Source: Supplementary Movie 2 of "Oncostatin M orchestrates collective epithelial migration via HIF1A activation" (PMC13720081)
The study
The authors treat MCF10A cells, a non-tumorigenic human mammary epithelial line, with the cytokine Oncostatin M (OSM) or other ligands, and use live-cell imaging, molecular profiling and knockdowns or inhibitors to study how the cells arrange themselves and move.

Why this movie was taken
It is the drug-treated member of a pair. Cells received OSM (10 ng/ml) together with 50 µM Compstatin, an inhibitor of complement component C3; the companion movie shows OSM plus DMSO vehicle. Cells were plated sparsely on collagen-coated 24-well plates, and the drug was added at the same time as the ligand. Single panel, greyscale Incucyte S3 images, with no fluorescent marker indicated. Images were taken every 30 min for up to 48 h. The clock at top left appears to be hours:minutes; the usable frames run from 37:00 to 48:00. No scale bar is visible.

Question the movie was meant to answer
With Compstatin present, how do OSM-treated cells position themselves and move relative to their neighbours, compared with vehicle?

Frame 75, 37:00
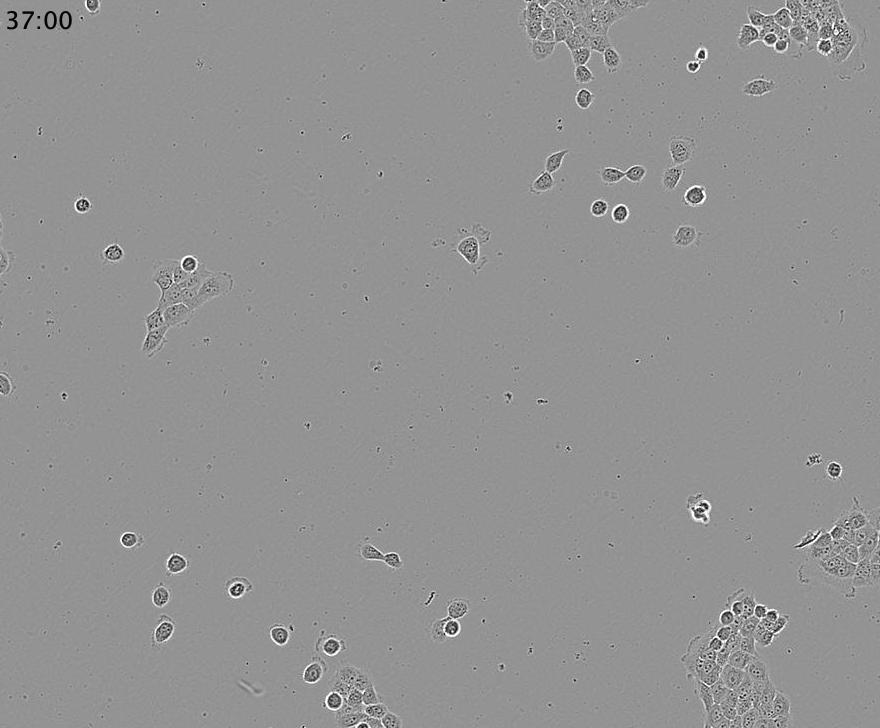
These are MCF10A mammary epithelial cells on collagen, where they adhere through integrins, crawl with lamellipodia and join neighbours through cadherin junctions. OSM acts through gp130 with OSMR or LIFR, driving JAK-STAT3 signalling, and in earlier MCF10A work it promoted tight clusters and collective movement. Compstatin binds C3 and blocks its cleavage into C3a and C3b. In migrating neural crest, C3a acting on C3aR draws cells toward each other, so the experiment asks whether C3, probably made by the epithelial cells themselves, helps OSM-treated cells gather or move together.

After 37 h with both ligand and drug, the cells are in a mixed state. Some form cohesive islands of up to dozens of closely apposed cells, several with broad, thin lamellae along their free edges, so junctions and spreading clearly persist with Compstatin. Many others remain single or paired, including a loose group below the upper islands whose members lie only a few cell diameters apart without merging. One pair there meets at a narrow point, either sisters after division or cells keeping a slender contact. Compact, bright-rimmed cells are weakly spread; some may be mitotic or dying. A single frame shows neither movement nor how this differs from vehicle.

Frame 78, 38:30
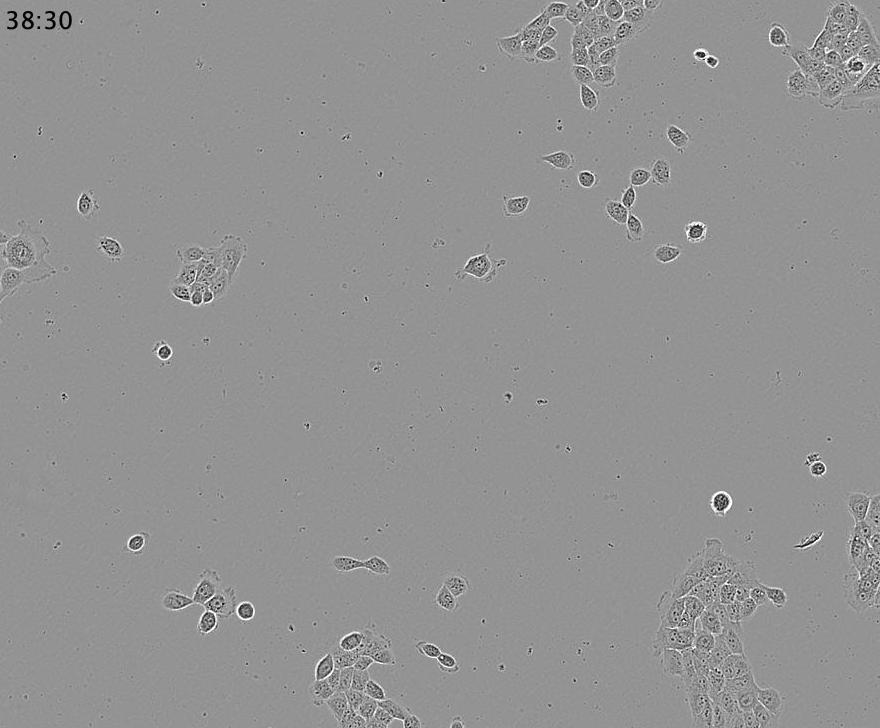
With C3 blocked, the cells still find and hold neighbours, but many small contacts look slender and some are short-lived. Four scattered cells at lower left changed partners before settling: three formed a chain by 37:30, one left it by 38:00, and by 38:30 a loose cluster of four was joined mostly at narrow points. In the loose group below the upper islands, which I described as not merging, five cells now form a chain rather than a packed island. Two of these five are probably daughters of a cell that divided there by 37:30, so the chain owes part of its length to birth. A threesome elsewhere became four by 37:30, probably through division of its rounded cell, and by 38:30 two separate pairs occupied that area, which suggests it split.

Established islands behave differently. The lower-right island stayed cohesive while its front cells pushed out broad lamellae and its rounded marginal cells flattened, consistent with Rac-Arp2/3-driven protrusion coupled through junctions. The left island compacted from an elongated to a denser shape. Compstatin therefore abolishes neither adhesion nor collective spreading here. Random encounters could explain the new contacts, so whether attraction is weakened needs the vehicle movie.

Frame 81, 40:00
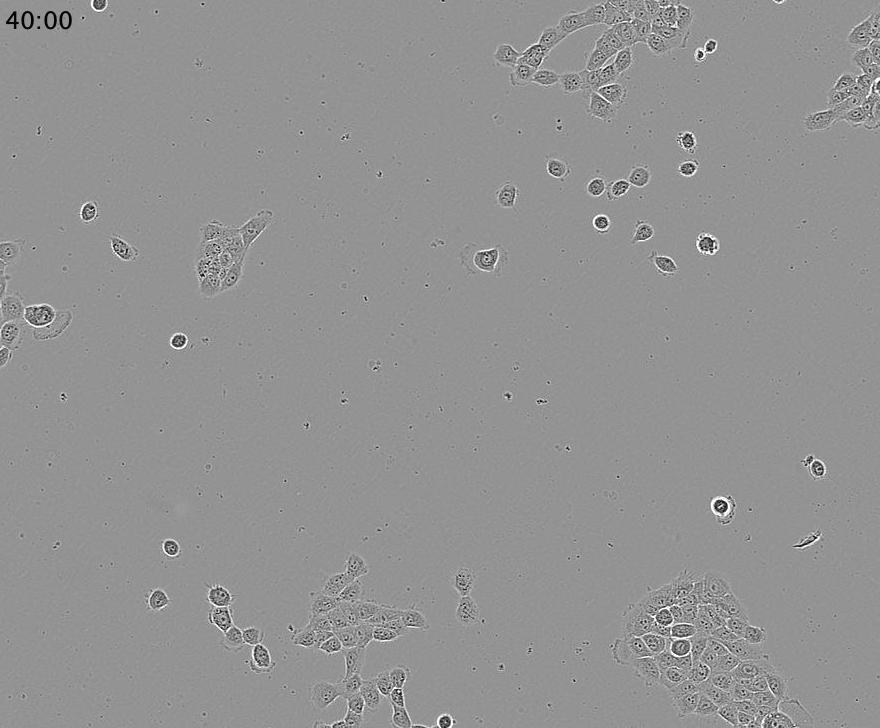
With Compstatin present, the cells still join established islands, while contacts among scattered cells turn over quickly. The five-cell chain below the upper islands broke up by 39:00 into a pair and singles; by 40:00 three cells had formed a new short chain, probably because small junctions yield to the pull of crawling neighbours before they mature. Turnover is not universal, since the pair above the lower-middle island stayed together.

That island gained two other pairs: one connected to its flank by 39:00, the other to its top by 40:00. It became branched, with a narrow bridge between its parts. The upper island's two lobes joined at their free ends by 39:30, enclosing a cell-free gap, so collective protrusion and new adhesion continue. Division adds cells too: the rounded cell beside the lower-left cluster was replaced by two small, touching cells by 39:00.

Captures by islands could reflect residual attraction, but a large target is also easier to hit by chance.

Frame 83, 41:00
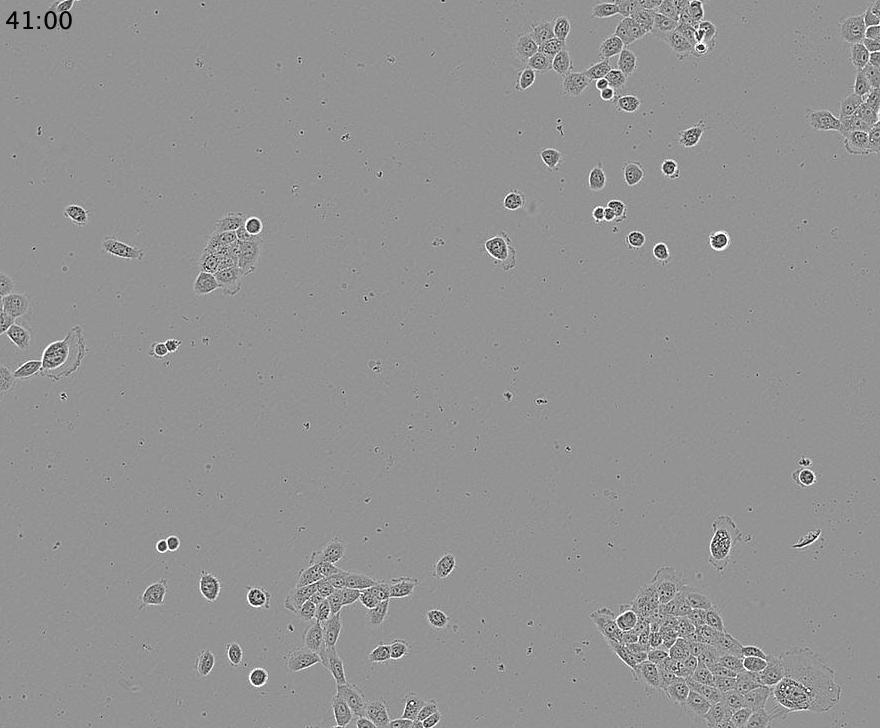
With C3 blocked, scattered cells are now separating faster than they join. The five-cell lower-left chain split into two pairs and a single by 40:30, then into five singles by 41:00. The pair above the lower-middle island, until now my example of a stable contact, stretched to a thin tether and parted, as expected if opposing traction outpulls a small cadherin junction. The loop in the upper island also opened, leaving its left lobe as a small cluster, and two cells left the lower-middle island, so narrow links in islands fail too. The dense lower-right island held together while a very large cell at its edge spread a broad lamella.

Division keeps making new neighbours: two isolated round cells on the left each became touching daughters, and one in the loose group probably did too. Some pairs therefore reflect birth rather than attraction. Separation fits weakened attraction or contact repulsion, but ordinary motility could also produce it; only vehicle can assign it to Compstatin.

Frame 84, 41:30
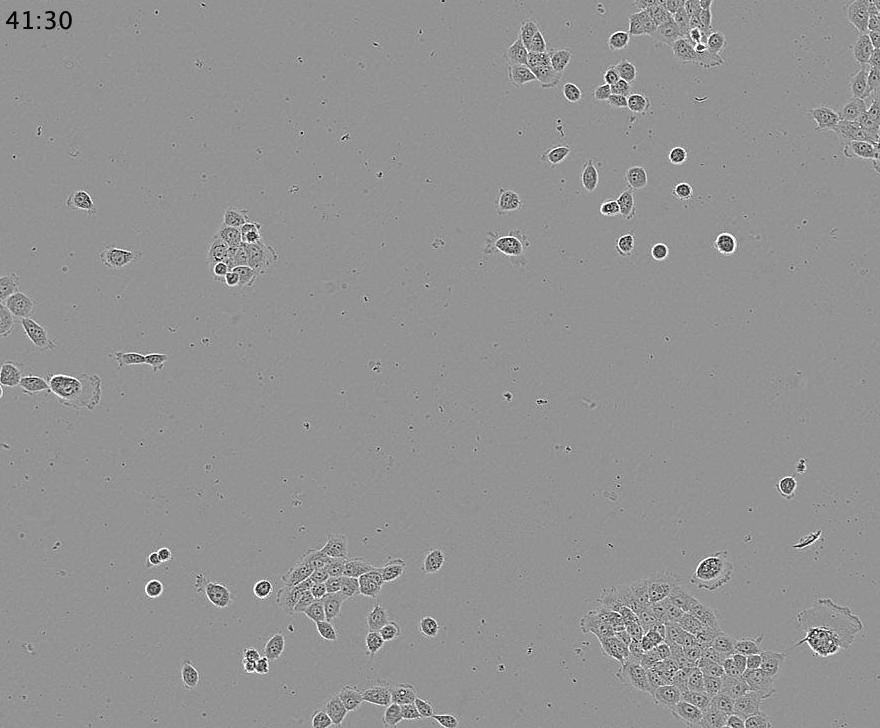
With C3 still blocked, the islands are now breaking up at their narrow links, extending the separation seen among single cells. The lower-middle island lost the column of cells joining its two halves, leaving a compact upper cluster and a separate row below. Beside them, the pair that had already come free now forms a threesome with another cell, probably one shed from the island's flank, so detached cells can still re-associate. The upper island's left lobe is now fully isolated, with a smaller cluster and two singles beside it. The very large cell left the lower-right island, its broad lamella facing outward and a thin process, probably a retraction fibre, trailing back. This looks like leading-edge traction outpulling a limited junction, while the densely packed cores, which share many contacts, hold.

The daughters on the left flattened and extended in opposite directions, still joined at a narrow point. Another lower-left cell rounded up, probably entering mitosis, and the round cell below was replaced by a tight group of small round bodies, either an abnormal division or apoptotic fragmentation. Only vehicle can show whether Compstatin causes the fission.

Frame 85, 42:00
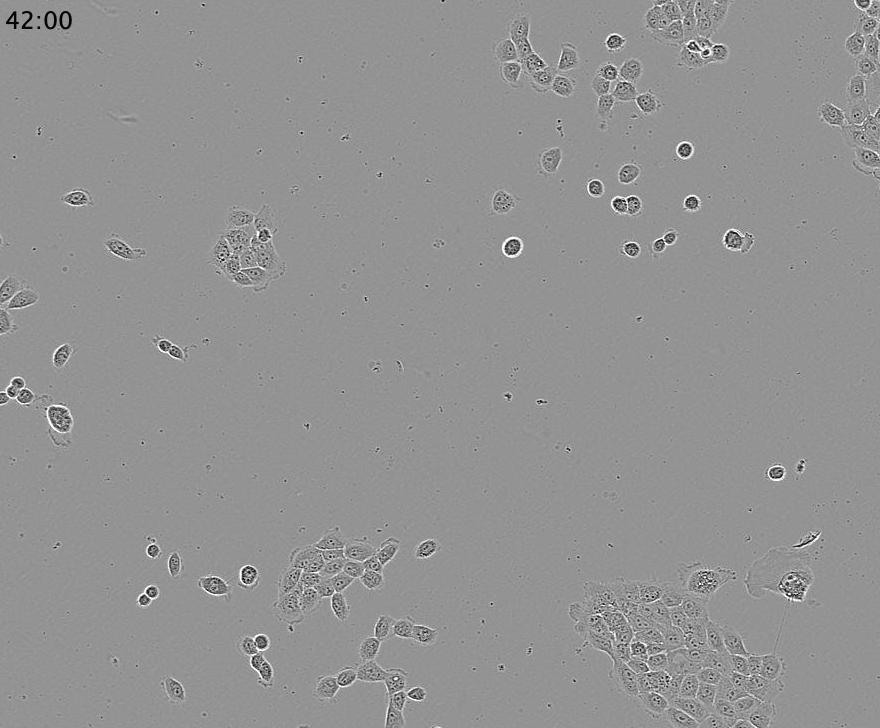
With C3 blocked, the cells can still rebuild contacts they have just lost, so the fission at 41:30 was partly reversible. The detached threesome below the lower-middle island has been drawn into a branched chain with the row beneath it, though the compact upper cluster stays separate. The large cell above the lower-right island flattened and now touches its top edge. The very large cell moved on and swung its lamella round by roughly a quarter turn, still tethered to the island by a long, thin process, so its polarity can turn within 30 min.

Division keeps supplying pairs: a lower-left round cell and one in the loose group each became two small touching cells. Another lower-left pair has already separated, whereas the stretched daughters on the left shortened and stayed joined.

The small round bodies I suspected were apoptotic were probably living cells, since intact, partly spreading cells now occupy that spot. Regained contacts weaken any case for simple loss of attraction; random encounters remain possible.

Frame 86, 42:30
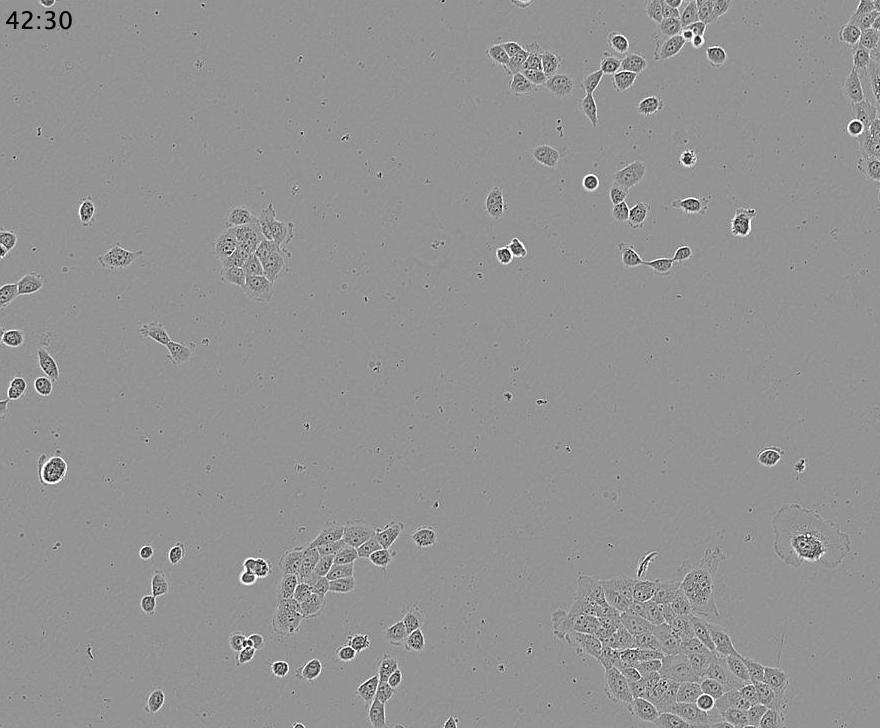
With C3 blocked, contacts rebuilt at 42:00 are already failing, so regaining contact did not mean keeping it. The branched chain under the lower-middle island broke into a threesome, a pair and a short column, probably because crawling cells pull small junctions apart before they can mature. Its compact upper cluster and the left island held.

Scattered cells keep forming small contacts. Three cells in the loose group are now linked by thin tethers, and four others form a chain nearby. The isolated round cell there became two touching daughters, while the daughters on the left spread again in opposite directions, joined only at a narrow point.

The very large cell has lost its visible link to the lower-right island and spread a lamella almost all around, suggesting its front-rear polarity has relaxed. By contrast, the large cell at that island's top edge now fits more closely against it and protrudes outward. Vehicle must decide whether Compstatin causes this turnover.

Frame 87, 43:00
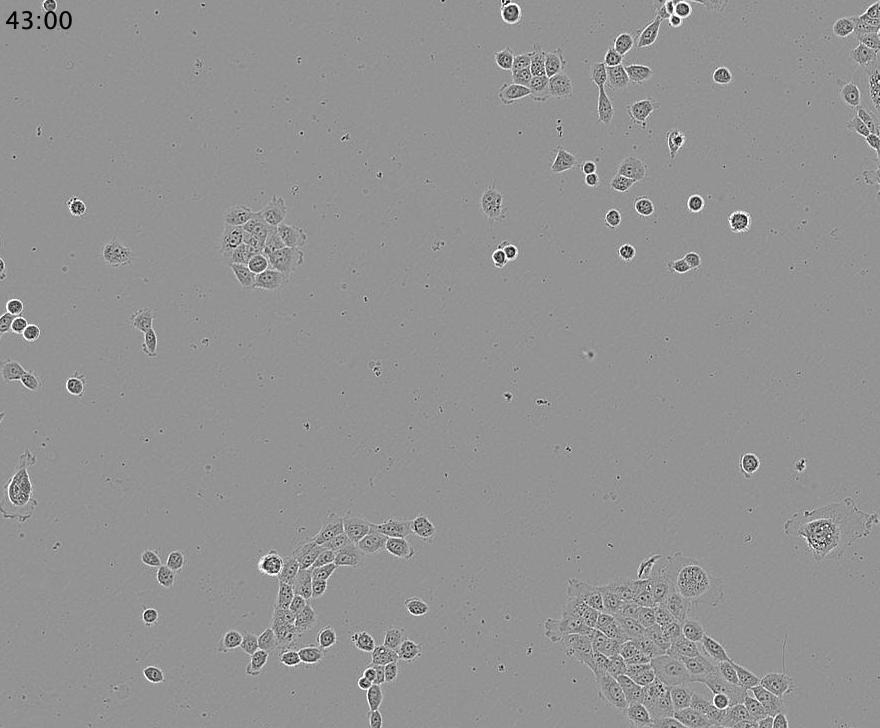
With C3 still blocked, gathering now outpaces separation around the lower-middle island. The tight foursome beside its base spread into a short chain touching the island, and the single cell off its upper arm joined that arm. Below, two of the threesome and probably one of the pair met the column in a branched chain, so these small junctions can reform within 30 min, although one cell nearby was left free. Two small round cells touching in that chain are probably new daughters. The lower-left singles rearranged too: one cell left its partner and met two others in a threesome.

The loose group shows the opposite trend. Its tethered threesome became a pair and a single, and its chain of four became a pair and two singles, while an isolated round cell there was replaced by two touching daughters.

The large rounded cell at far left flattened, moved and spread lamellae at both ends without visibly dividing. Beside the island, several round bodies gave way to one large round cell, perhaps failed cytokinesis or blebbing. Island capture again fits either residual attraction or chance encounter with a large target.

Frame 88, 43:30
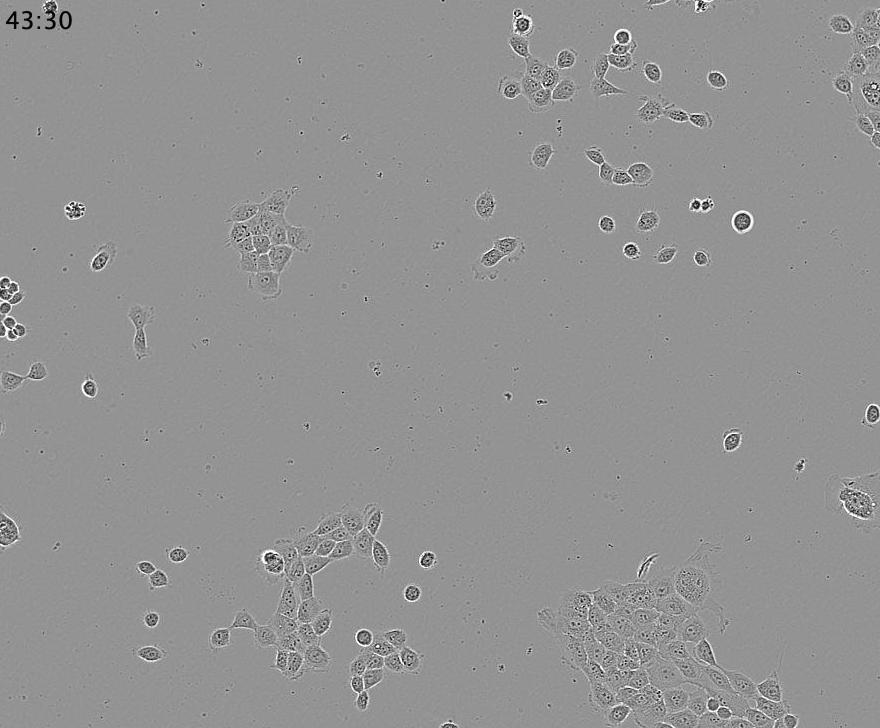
With C3 still blocked, gathering continues around the lower-middle island, where reforming contacts now pull cells into a closer-packed sheet. Its branched chain below condensed into a compact cluster and most loose cells at its base joined the sheet, probably as small junctions widened under actomyosin tension. One capture was brief: the cell that joined its upper arm at 43:00 appears to have left.

Post-mitotic spreading also creates contacts. In the loose group, two round daughters flattened and joined a neighbouring pair in a chain of four; another daughter pair spread in opposite directions, still narrowly joined. Yet an established pair there separated, and the lower-left threesome lost a member.

The very large cell advanced toward its broad lamella, away from the lower-right island, so its polarity has returned. On the left, a round cell became a cluster of small bodies, either blebbing or apoptotic. This mixture still cannot distinguish residual attraction from chance encounters.

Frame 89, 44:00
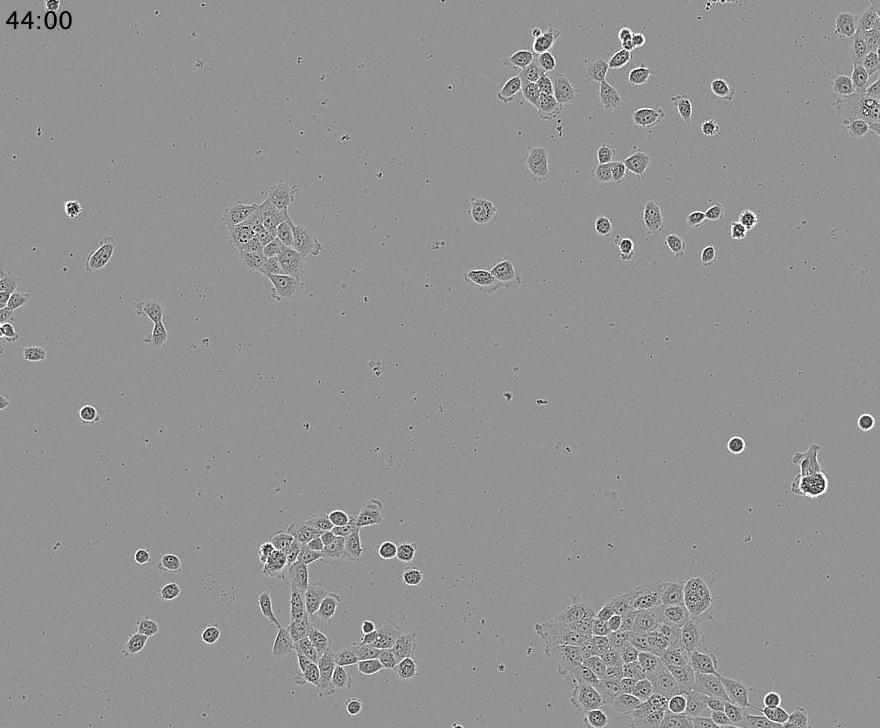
With C3 still blocked, the lower-middle island keeps growing by fusion while its free margin sheds cells. The compact cluster below has linked to the island's base through a short row of cells, so two multicellular groups merged. At the opposite side, one cell rounded and detached, and its former neighbour hangs on by a thin tether. A larger set of shared junctions probably resists traction better than one small contact.

Scattered cells again swapped partners. The lower-left pair separated while two nearby singles met, and the threesome beside the upper island broke into singles. The chain of four in the loose group instead drew closer together, and the large round cell there became two touching daughters.

The very large cell moved back toward the lower-right island while most of its lamella collapsed, probably through RhoA-driven contraction, leaving one protrusion. The large cell at that island's edge also drew in its lamella but stayed joined, so retraction need not break adhesion.

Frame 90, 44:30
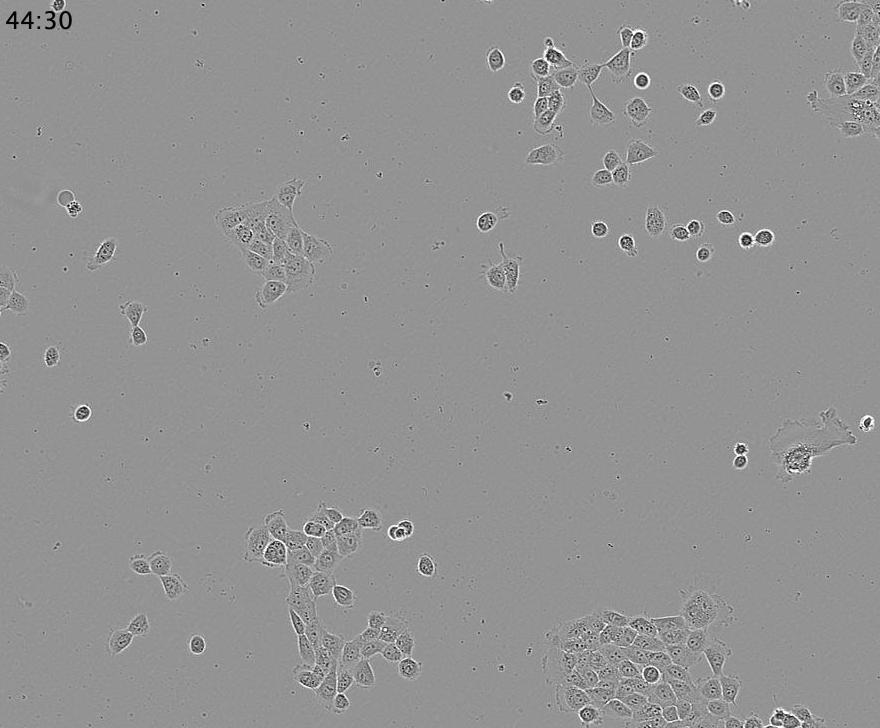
With C3 still blocked, the lower-middle island recovers at its margin, so the loosening I noted at 44:00 was partly reversible. The cell that hung on by a thin tether appears to have been drawn back, as slender cells now lie flat along the column. The refractile cells at the island's upper left corner gave way to spread cells beside one rounded cell, and the cluster below shares a broader junction with the base. Tether shortening under actomyosin tension probably helps reseal such gaps.

Scattered cells also gathered: three lower-left singles met in a threesome, and a chain linked the upper island to the group beside it, though two cells now lie free at its other flank.

The very large cell rebuilt a broad lamella facing away from the lower-right island, so its collapse was a brief contraction, probably part of a Rac-RhoA cycle. At far left, a shrunken cell carries a clear, balloon-like blister, suggesting death. Residual attraction and chance encounter both remain possible.

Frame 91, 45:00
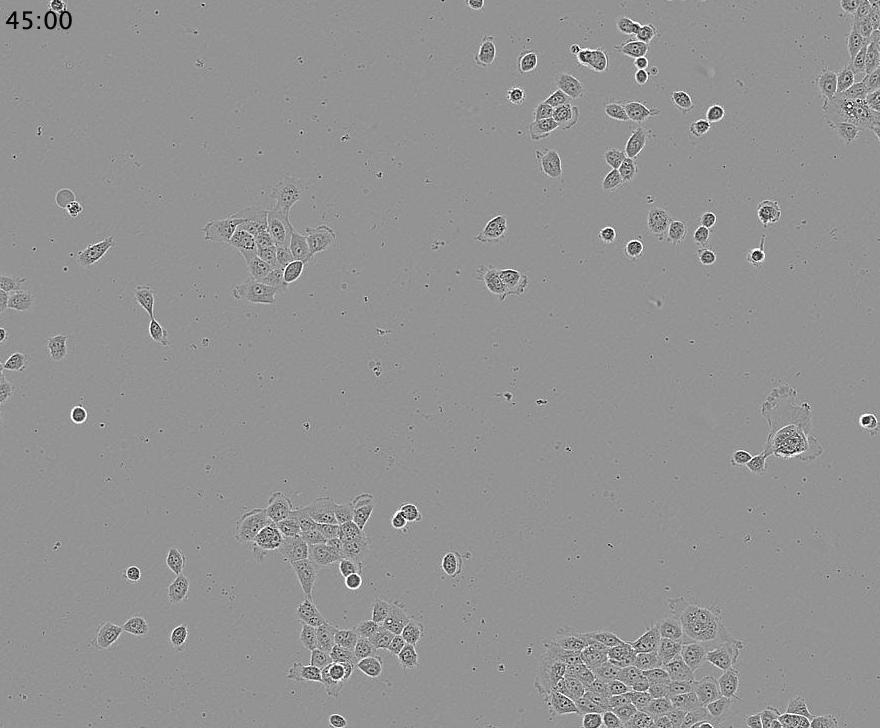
With C3 still blocked, the recovery at 44:30 did not last: the lower-middle island gathers into two compact masses while the column between them thins to a single stretched cell. Contraction within each mass probably draws cells inward and loads the bridge, which has few junctions to share the tension. A cell at its base also came free.

Small contacts failed elsewhere. The chain linking the upper island to its neighbours broke into short groups, and the lower-left threesome lost a member. In the loose group, a round pair separated, one cell keeping a thin process pointing toward its former partner, probably a retraction fibre or the last of a tether. Neighbours there re-paired, and two singles above them met.

The very large cell swung its lamella to a new side, so its polarity turned again. The two small cells beside it spread, and one now touches it. Loss and regain still run together, which ordinary motility could explain.

